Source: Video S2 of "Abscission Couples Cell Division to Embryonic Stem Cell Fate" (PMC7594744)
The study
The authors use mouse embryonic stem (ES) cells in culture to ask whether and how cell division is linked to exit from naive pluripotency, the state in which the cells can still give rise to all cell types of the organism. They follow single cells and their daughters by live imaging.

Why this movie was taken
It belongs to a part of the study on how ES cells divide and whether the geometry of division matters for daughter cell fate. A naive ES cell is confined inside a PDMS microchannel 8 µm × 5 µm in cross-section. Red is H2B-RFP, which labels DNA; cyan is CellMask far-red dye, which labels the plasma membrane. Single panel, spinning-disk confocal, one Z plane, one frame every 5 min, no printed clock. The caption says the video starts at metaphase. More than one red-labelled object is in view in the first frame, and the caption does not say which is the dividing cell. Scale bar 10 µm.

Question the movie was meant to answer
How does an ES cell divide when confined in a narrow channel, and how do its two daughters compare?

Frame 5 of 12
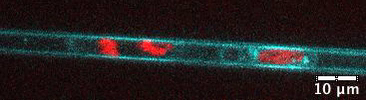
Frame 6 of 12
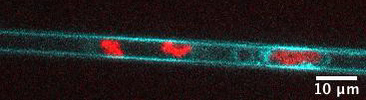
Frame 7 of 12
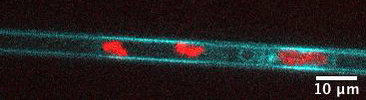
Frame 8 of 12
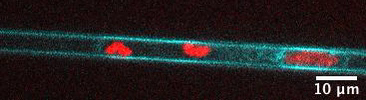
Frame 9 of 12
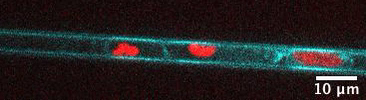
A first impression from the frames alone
The haze may be the second daughter's own polar cytoplasm, which would reopen a strongly unequal division. Seen: the haze starts close to the outer edge of the nearer chromosome set from late anaphase onward. When the sets relax inward in frames 11-12, its onset also seems to move in, from about 11-12 to about 9-11 µm from the partition. A fixed boundary with another cell should not follow the chromosomes back. No cross-channel line is ever seen at the haze onset, although the far end and the new partition both show one at times. Established: spindles exclude membrane organelles, which collect towards the poles. Inference: the haze could be this daughter's own membrane-rich cytoplasm, and the cell could extend to the bright membrane about 28 µm from the partition, giving a split of roughly 1:2 in length. The notes favour equal daughters, and the question asked of the movie depends on this. Against it, the haze onset barely moved outward during anaphase, and the inward shift is near measurement error.

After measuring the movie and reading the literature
Squeezed stem cell may split one to two
In one movie of a stem cell dividing in a narrow channel, one daughter may be about twice as long as the other, because the haze beyond her chromosomes could be her own cytoplasm; the movie cannot settle this, and the paper already uses it as an example of unequal division.

The test that would settle this, a cytoplasmic dye in only one of the two cells or a z-stack, cannot be run on this movie; there is one dividing cell and no second channel movie. The interpretation therefore stays open.

A mouse ES cell divides in an 8 x 5 µm channel beside another cell. The left daughter has two visible ends. Beyond the right daughter's chromosomes the CellMask signal changes from a dark interior to a haze that runs to a bright membrane by the neighbour's nucleus.

The step is there in 12 of 12 frames and lies within 2 µm of the outer chromosome edge in 8 of 8 frames from frame 5. In the four frames with a partition it moves inward: the side-wall marker goes from 11.2 to 8.9 µm, in both walls separately, while the mirror position in the other daughter moves 13.1 to 12.5. The haze edge itself, 12.0 to 9.4 µm, is ragged when rows are split. Weak lines at the onset exist in frames 6 and 12, at the chromosome edge.

If the haze is her own cytoplasm, the daughters measure about 14 and 28 µm, ratio 0.50-0.52. In favour, both lengths hold within about 5% in 4 of 4 frames while the onset retreats by a fifth; the left pole has a smaller haze; and the cross-section total hardly changes at the onset. The membrane-free spindle zone is known in other cells; that it explains this haze is inference.

Against it, wall signal falls at the onset in 12 of 12 frames, as if the cell ended there. Over the whole movie the length to the bright membrane shrinks from about 46 to 42-43 µm, while the length to the wall fall, 23-27 µm, has no trend. That shorter cell has a central plate at metaphase, a more ordinary volume, and a daughter ratio of 0.62-0.79. A fluid gap with blebs is also possible. I put own cytoplasm at 0.45, neighbour 0.33, gap 0.17, artefact 0.05.

Unequal division here is not new. The paper cites this video for it, shows the same cell in Fig S3A and plots 8x5 ratios of about 0.5 to 0.94, mean about 0.76. Both readings fit that range and both give unequal daughters, so the figure cannot choose between them. Only the nature of the haze remains open.

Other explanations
A. The haze is the neighbour's cytoplasm and the daughter ends near the onset. Probability about 0.33. For: left end to wall-fall 23.0-27.0 µm with no trend in 12 frames; plate at 0.52-0.56 of that length in frames 1-2; about 0.9-1.1 thousand µm3, similar to a rough eye estimate for the 10x10 cell; the Fig 3G pair is about 29 µm long by eye at 7 h; weak onset lines in 2 frames. Ratio would be 0.62-0.79. Against: the 20% retreat; the onset tracks the chromosomes; a bright membrane separates haze from neighbour.
B. A fluid or debris-filled gap with blebs. Probability about 0.17. For: wall excess in the haze (45-77) no higher than beyond the neighbour (71-88); vesicle-like bodies in frames 4-7. Against: haze interior (53-72) brighter than the channel beyond either cell (27-32 left, 44-53 right).
C. Focus, shading or bleed-through. Probability about 0.05. Against: flat background, moving step.

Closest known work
Nearest: PMC7594744 (opened, source). Same movie, cited for confinement-induced unequal division; ratio 0.50-0.52 equals the lowest plotted 8x5 point, not identified as this cell. Left over as new: only the untested reading of the haze.
PMC9066052 (opened, passages): membrane-free spindle exclusion zone with endomembranes packed outside; same principle, no channel.
PMC3382600 (opened, passages): confined HeLa give unevenly sized daughters; other cell and slab geometry.
PMC6095894 (abstract opening only): mammalian cell volume and size control; no haze in what was read.
Cadart 2014, cited by the source for confinement asymmetry, was not found by search.

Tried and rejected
Constancy of mother length: to bright membrane CV 3.9% but with a downward trend, to wall-fall CV 5.0% without trend; it does not support the leading reading and leans to rival A. Partition at mid-spindle fits either boundary. Texture against shot noise does not separate cytoplasm from fluid. Volume comparison rests on eye-measured figure panels. Wall fall alone as proof of a cell end: downgraded, since the left pole also shows haze with lower wall signal and the cross-section total is nearly unchanged. The total itself is weak evidence: the channel beyond the neighbour reads 63-68 and the empty left 35, so the baseline at the haze is unknown. Haze-onset shift by row halves was not clean.

